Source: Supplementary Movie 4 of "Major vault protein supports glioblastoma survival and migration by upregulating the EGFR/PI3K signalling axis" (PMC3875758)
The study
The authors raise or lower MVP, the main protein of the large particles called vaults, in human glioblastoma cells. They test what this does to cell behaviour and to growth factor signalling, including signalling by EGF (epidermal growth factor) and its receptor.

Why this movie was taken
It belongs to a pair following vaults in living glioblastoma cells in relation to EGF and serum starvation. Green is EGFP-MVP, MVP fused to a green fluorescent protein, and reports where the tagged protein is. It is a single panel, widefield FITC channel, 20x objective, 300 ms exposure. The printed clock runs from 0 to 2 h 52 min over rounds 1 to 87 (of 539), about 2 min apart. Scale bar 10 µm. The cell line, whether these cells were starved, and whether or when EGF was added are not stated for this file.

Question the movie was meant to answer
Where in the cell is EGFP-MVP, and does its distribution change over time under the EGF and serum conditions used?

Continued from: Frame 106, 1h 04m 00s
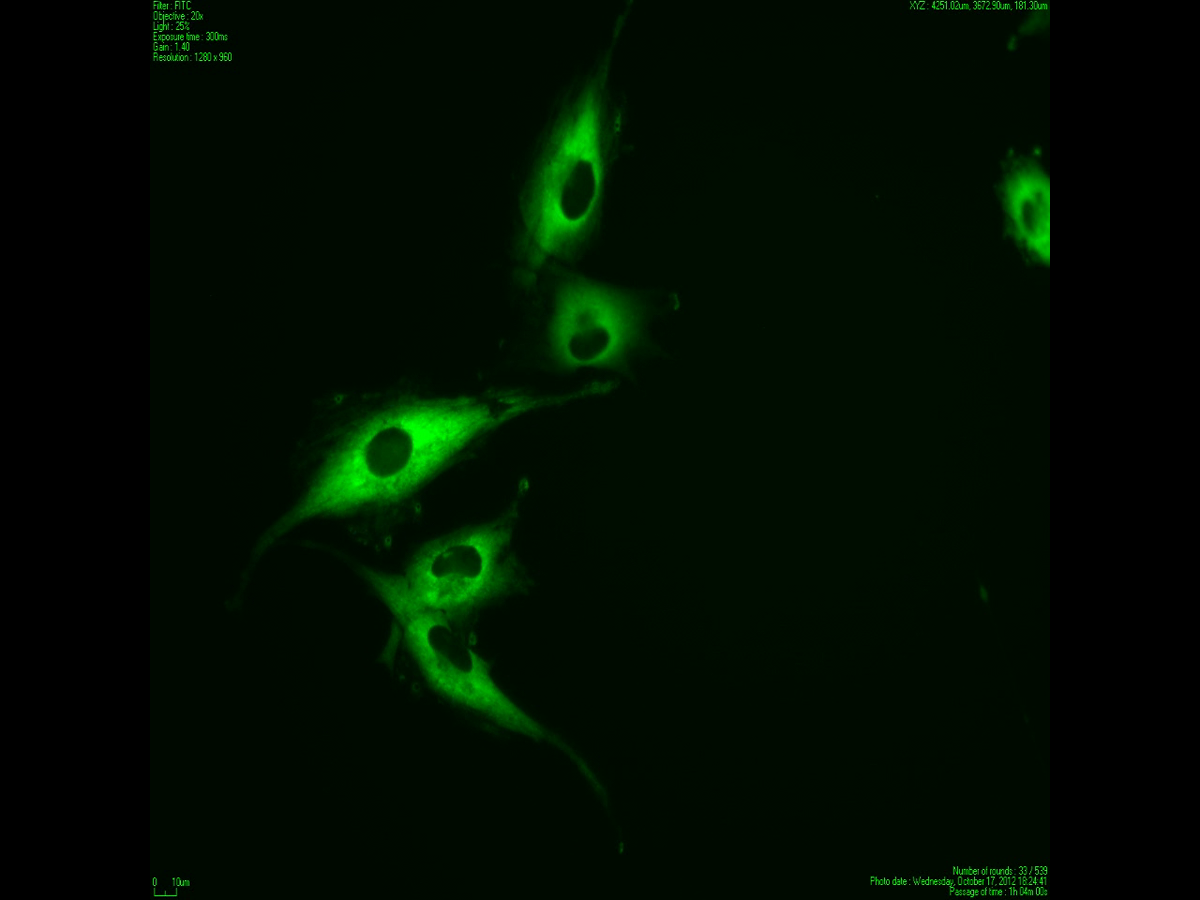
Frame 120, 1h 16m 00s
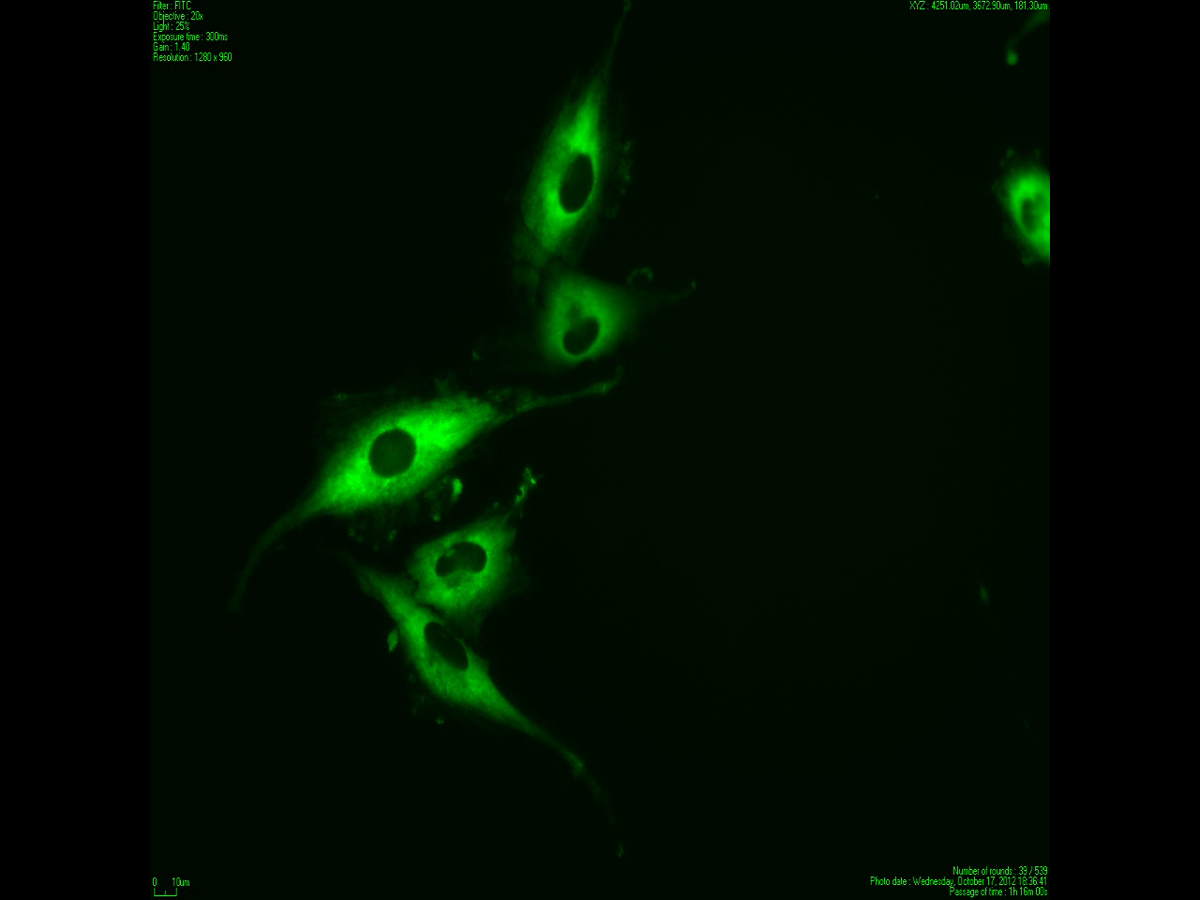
The lower cell of the pair is now drawing in its slender outgrowths, while its neighbour concentrates ruffling at its pointed corner. The lower cell's long upper arm thins until its middle drops out of view by 1 h 12 min. A faint stretch still lies against the large cell's process at 1 h 16 min, so the arm has probably emptied of cytoplasm or broken rather than simply withdrawn. The forked side projection shrinks to a compact, detached-looking body. A flank ruffle, bright at 1 h 08 min, fades within 4 min. Its tail straightens and thins beyond a small bulge, probably cytoplasm drawn bodyward by contraction.

The upper cell's spike tip compacts, then unfolds by 1 h 16 min into several bright, branching folds as the flank skirt recedes, completing that shift in protrusion. The large cell's crescent ruffle appears by 1 h 12 min and condenses by 1 h 16 min. The dim cell extends a thin process with a nearby curl while its body and nucleus shift about 4-5 µm away, consistent with protrusion and contraction operating together.

The nuclei stay MVP-poor, so bright MVP spots still track folding margins, not a lasting relocation.

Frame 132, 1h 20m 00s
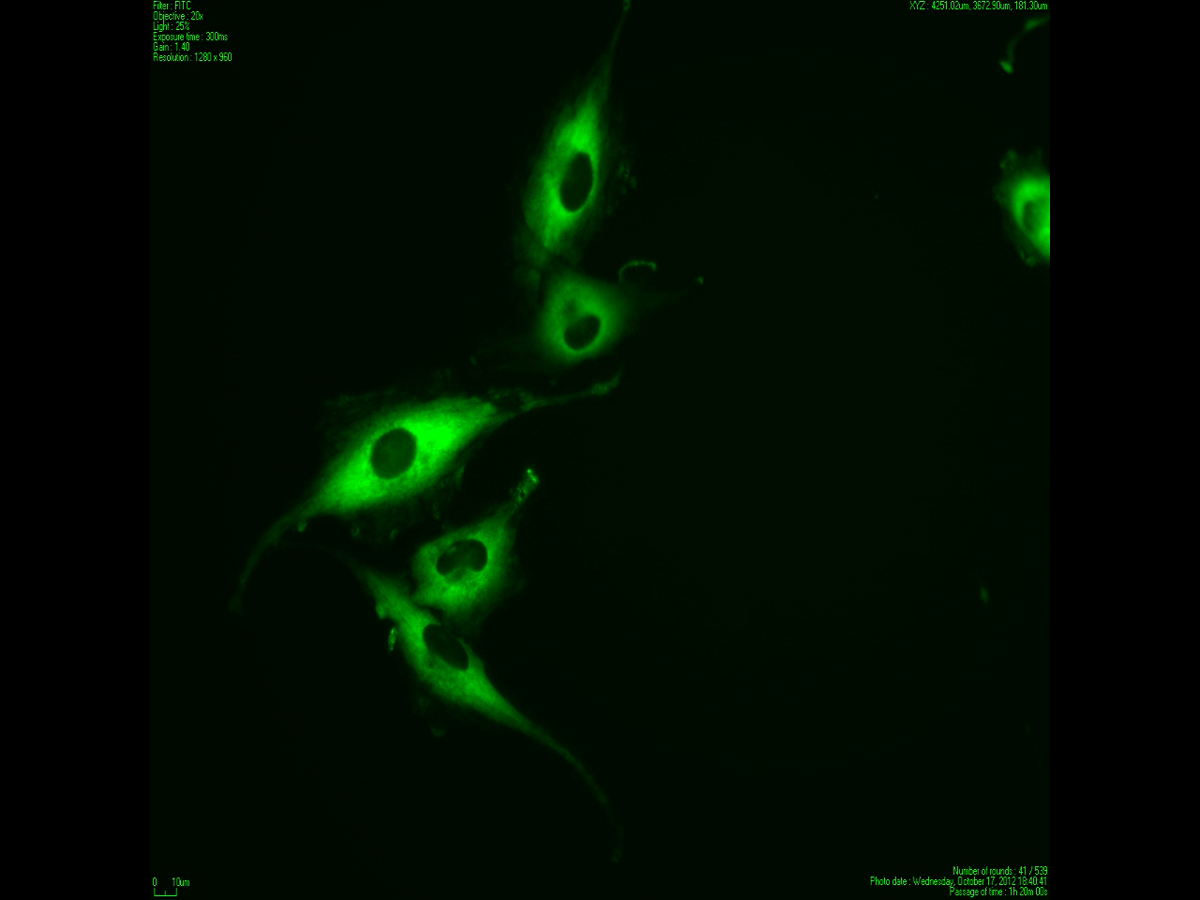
The cells are replacing old ruffles with new ones within 4 min. The large cell loses its condensed, MVP-bright ruffle, leaving only a faint flap at that margin, while a small bud appears on its lower process and a dim lamella shows more clearly along its opposite flank. The upper cell of the pair gathers its branching folds into a compact, club-like tip dotted with MVP, probably folded membrane at the end of a leading process.

The lower cell raises a new flank flap, next to which the compact body narrows and brightens, and its tail smooths as the bulge disperses. Its upper arm shows again as one faint thread reaching the large cell's process. Cytoplasm has probably refilled a thinned arm that never fully let go, although rapid regrowth is possible.

The dim cell's curl widens into an arch as its process tip advances about 3 µm, and the edge cell's lobes enlarge. Nuclei remain MVP-poor, so MVP still follows local folding. The signal within the large cell's nuclear outline has, however, about doubled since the start, as the cytoplasm around it also brightened. Cytoplasm lying above or below the nucleus is a likelier source than import.

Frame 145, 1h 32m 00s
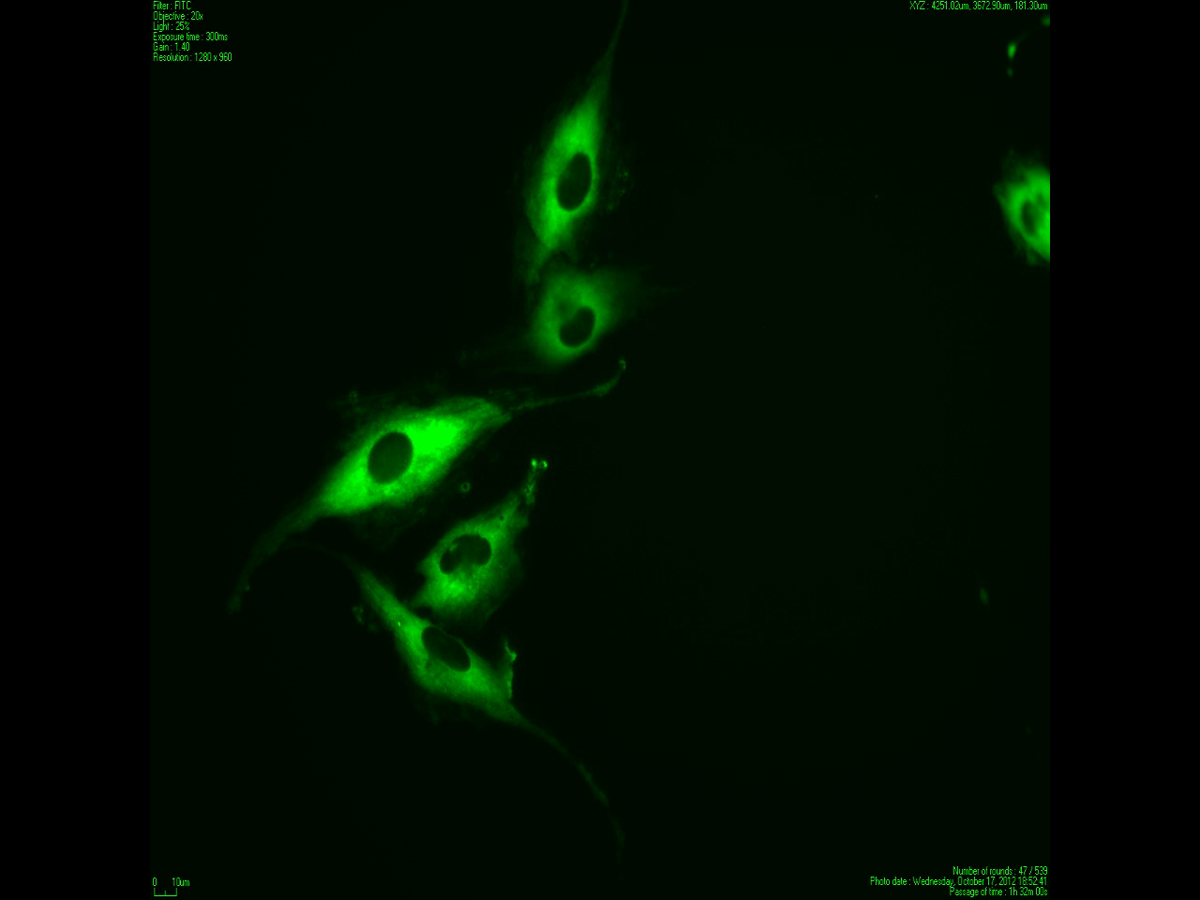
The lower cell of the pair is switching its ruffling from one flank to the other. Its flap opens by 1 h 24 min into an MVP-bearing arc around a dim lamella, shrinks to a compact spot by 1 h 28 min and leaves faint rings by 1 h 32 min. Meanwhile a small bump opposite grows into a jagged crest, which probably reflects a shift in where actin assembles. The compact body left from the forked projection moves against the cell by 1 h 24 min and dwindles to one tiny MVP-bright spot at its margin, as if the last of that projection were being taken back in.

The upper cell's club-like tip condenses into a bright knob, then splits in two as it advances about 6 µm. Cytoplasm fills the process behind it and the nucleus shifts about 2 µm the same way, suggesting that the cell body follows this leading process.

The dim cell's arch collapses and the bright tip of its process fades, though the process itself remains as a faint thread. Beside the large cell, a fold closes into a neat ring, more cup-like than before, though uptake is still unseen. MVP remains cytoplasmic.

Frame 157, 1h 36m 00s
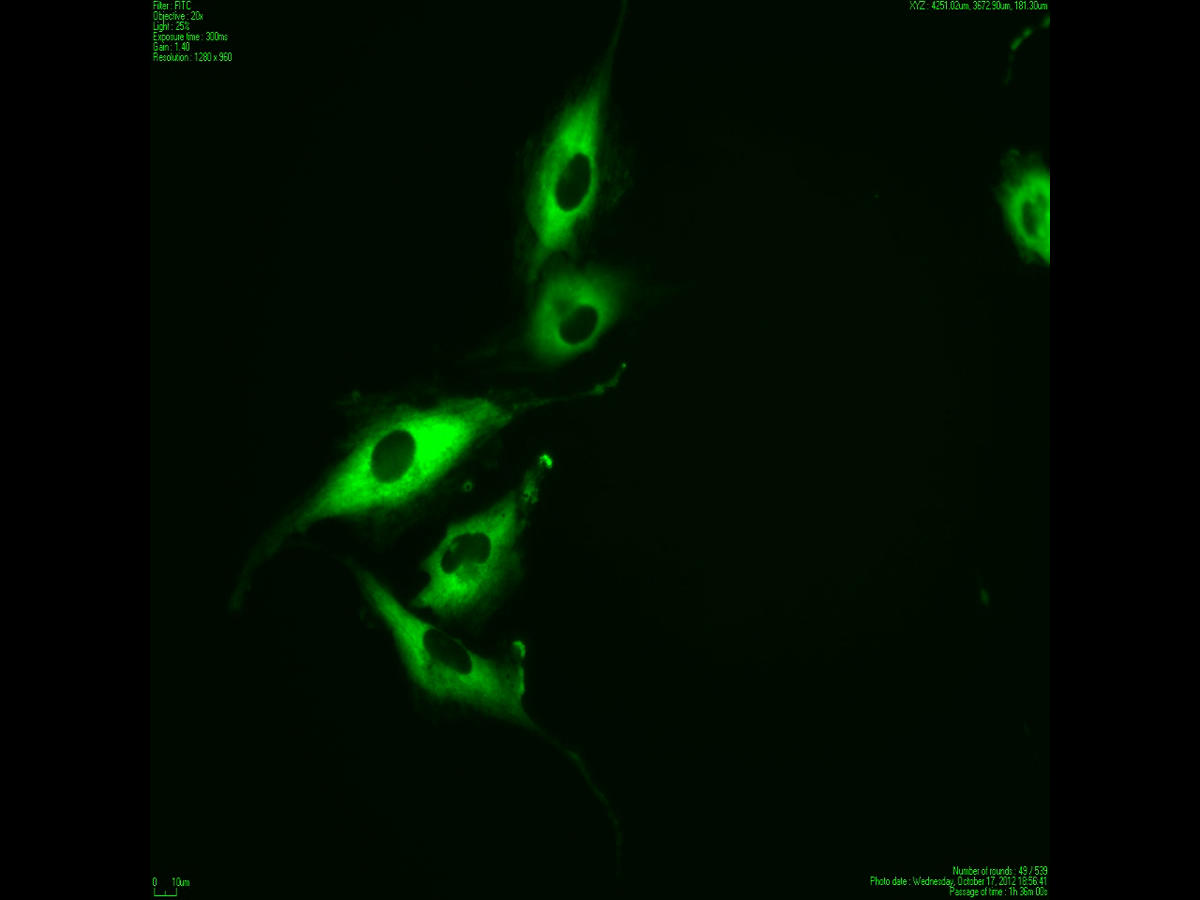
The lower cell of the pair is now extending its new flank protrusion. Within 4 min its jagged crest moves about 4 µm outward and becomes a smoother, hooked ridge, and MVP-bearing cytoplasm fills in behind it, widening the cell at the tail base. Actin assembly probably pushes the thin edge out before thicker cytoplasm follows. The opposite flank's rings have nearly faded and the tiny bright spot there is gone, so the switch of flanks is almost complete. That loss fits the remnant of the old projection merging with the cell, rather than a lasting MVP deposit.

The upper cell's two knobs become one bright hook about 3 µm further on, while its opposite margin becomes more deeply notched, consistent with front-rear polarity. The large cell's process tip tightens to a dot and a bead forms behind it. Its neighbouring ring persists unchanged, which gives no evidence of macropinocytic uptake.

The nuclei remain MVP-poor, with the kidney-shaped one still indented.

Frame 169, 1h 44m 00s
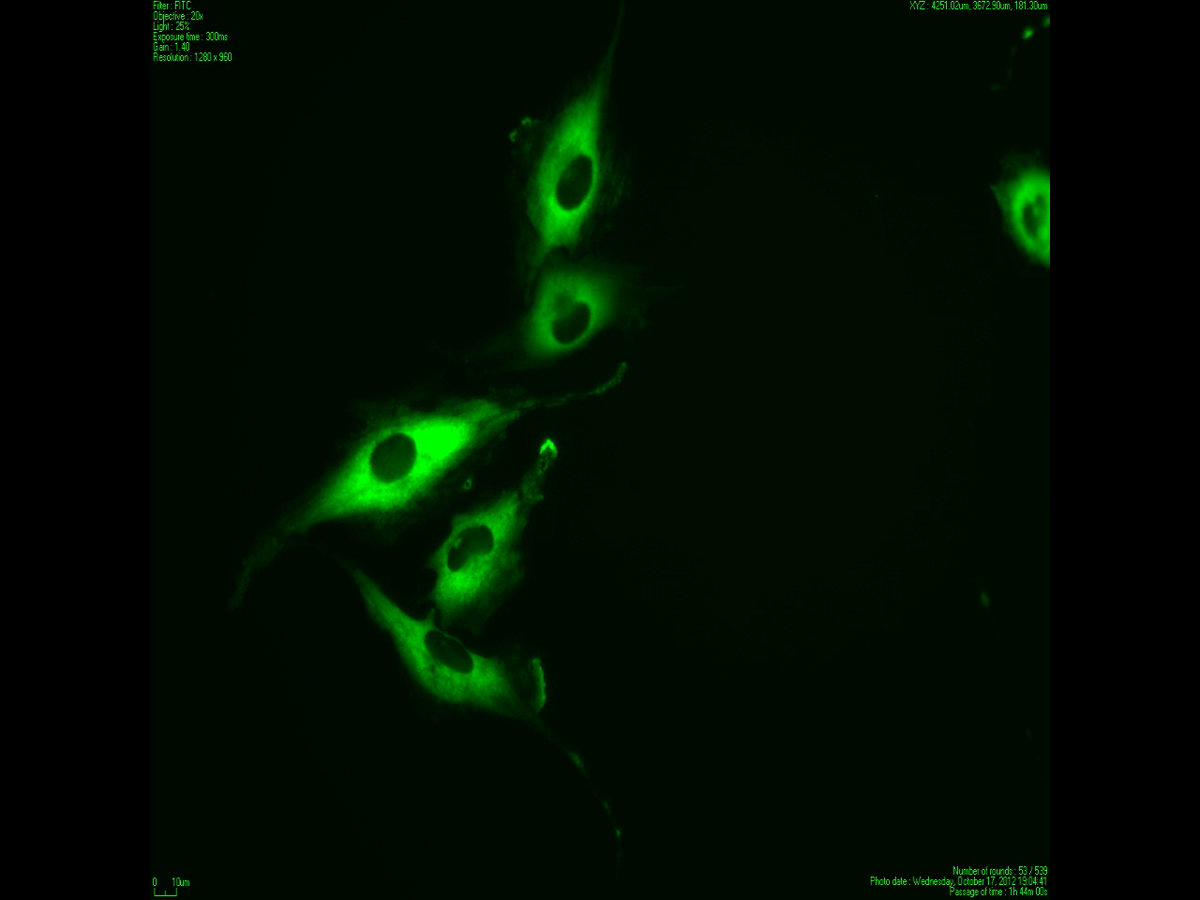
The upper cell of the pair is pulling in its rear while its leading process advances, as expected of a polarised migrating cell. Its rear corner withdraws about 6 µm by 1 h 40 min, then thins to a faint wisp as the thicker cytoplasm pulls in further, and the nucleus shifts about 2-3 µm forward. The MVP-bright hook condenses into a knob, then opens by 1 h 44 min into an arrowhead about 5 µm further on. Myosin contraction and adhesion release probably drive the retraction. A short spike now marks the lower cell where that corner left, either a new protrusion or a remnant of contact.

The lower cell's ridge smooths into a crescent and moves about 9 µm outward, ahead of a dim lamella. Thicker cytoplasm does not keep pace, so this protrusion is reaching out without yet carrying the cell body. Its tail thins into beads.

The uppermost cell raises a flank ruffle that breaks into spots. The kidney-shaped nucleus's notch narrows, again favouring indentation by cytoplasm, and MVP remains cytoplasmic.

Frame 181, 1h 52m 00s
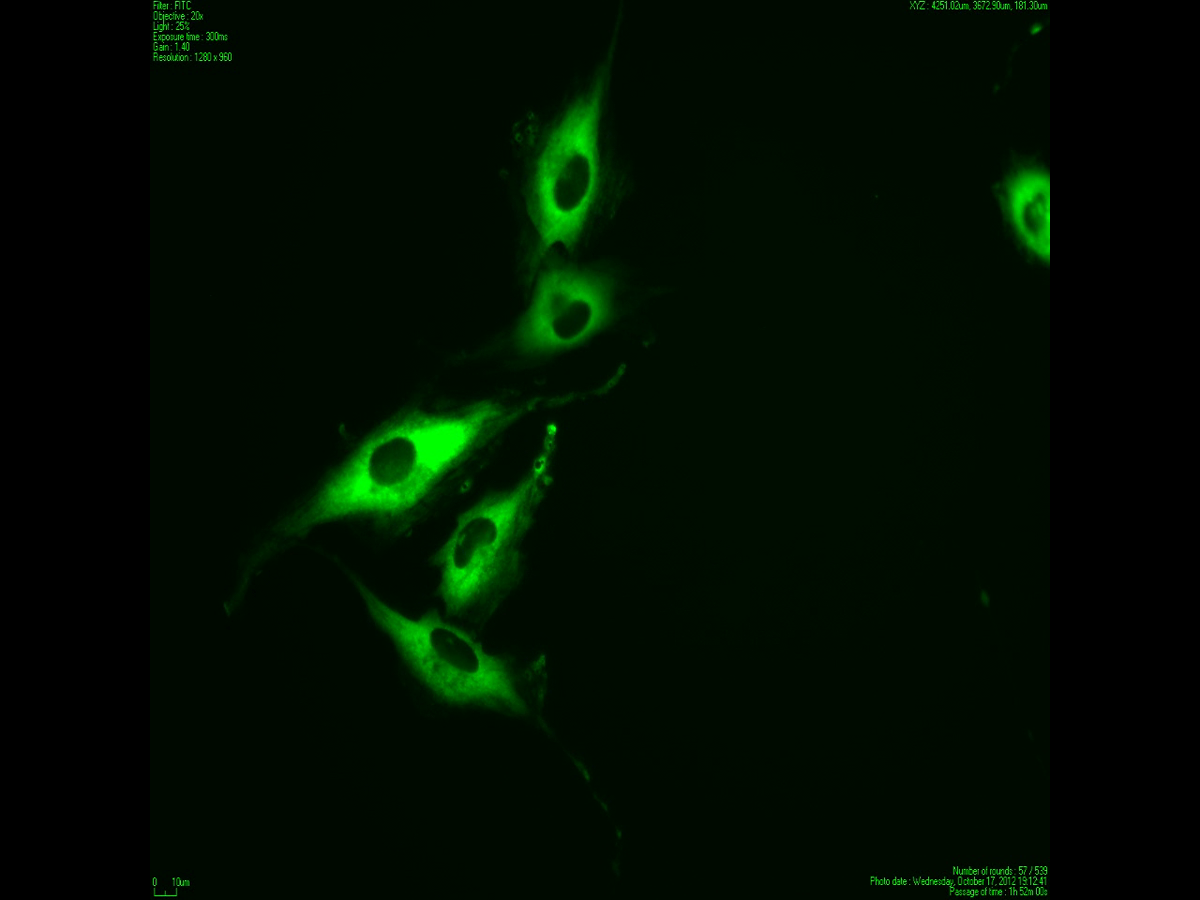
The upper cell of the pair keeps extending its leading process and moving its body after it. The MVP-bright arrowhead breaks into a row of spots by 1 h 48 min, then narrows by 1 h 52 min to a small knob about 6 µm further on, with ring-like swellings behind it. Their dark centres could be MVP-free vacuoles, including macropinosomes, or looped membrane folds. The nucleus follows by about 3 µm and stays deeply notched.

The lower cell loses its ruffle without replacing it. The crescent thins, then collapses to a faint, ragged triangle at about the same distance, so this protrusion has stalled, probably because actin assembly or adhesion failed. The nucleus still shifts about 3 µm toward that side, and the spike facing its neighbour blunts.

The uppermost cell's flank spots become faint rings, and its basal notch widens. The large cell raises a small new flank ruffle, while its older ring persists, still without visible uptake. No nucleus gains MVP.

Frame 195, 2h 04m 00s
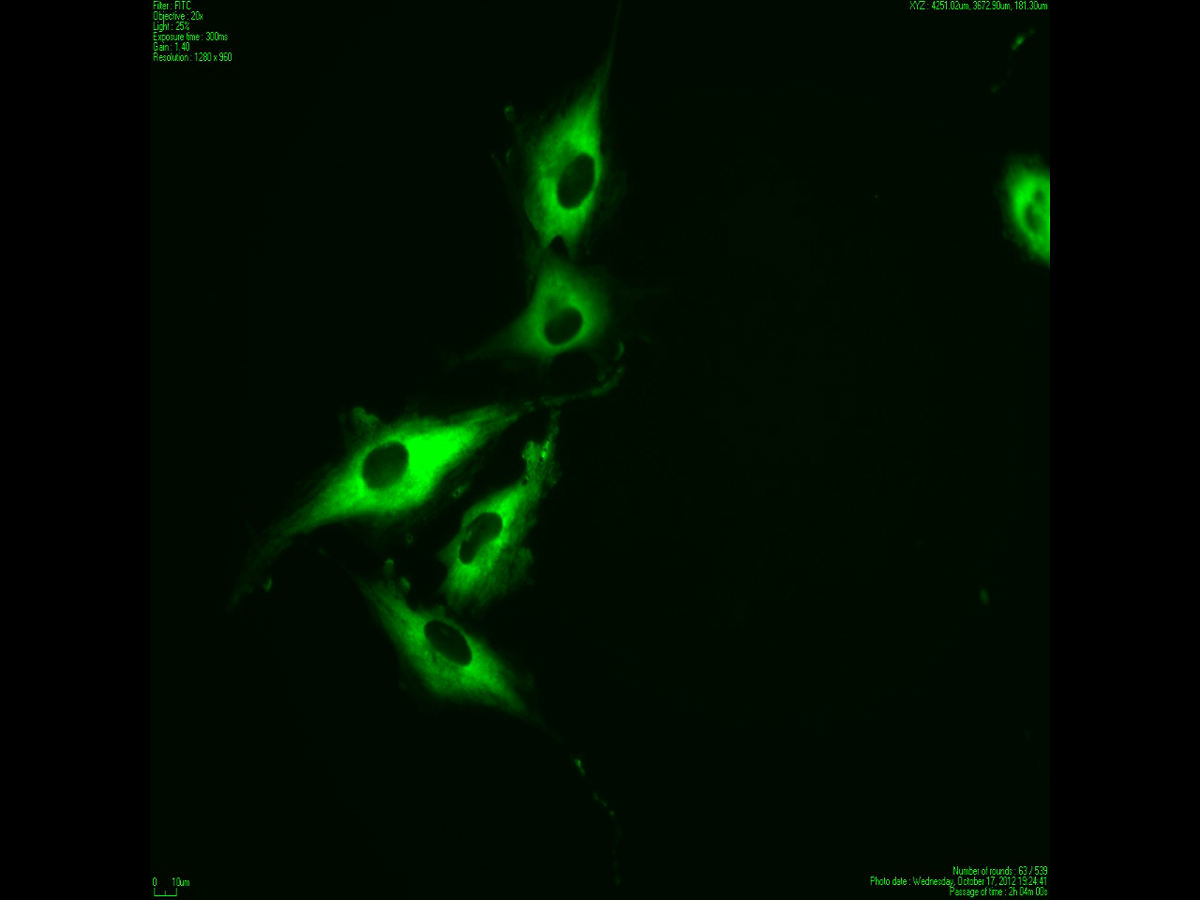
The upper cell of the pair advances its leading process close to the large cell's process, then shifts its ruffling back from the tip. Its MVP-bright knob moves about 6 µm by 2 h 00 min, while a side lobe swells behind it. By 2 h 04 min the tip dims and the lobe becomes a broad, spotted ruffle. Contact inhibition could explain this, but touch is unresolved and earlier tips also faded. The nucleus still follows by about 3 µm, with a shallower notch.

The lower cell abandons its stalled tail-side protrusion and ruffles on the opposite flank. A jagged, MVP-bearing flap rises near its upper arm by 2 h 00 min, then breaks into spots as the arm thins to a thread beyond a blunter body. The nucleus shifts about 4 µm toward that arm, reversing its previous drift, so this cell has not kept one polarity.

The large cell broadens its flank ruffle into a lobe, the dim cell raises folds toward the large cell's process tip, and the uppermost cell replaces its rings with thin projections. MVP remains cytoplasmic.

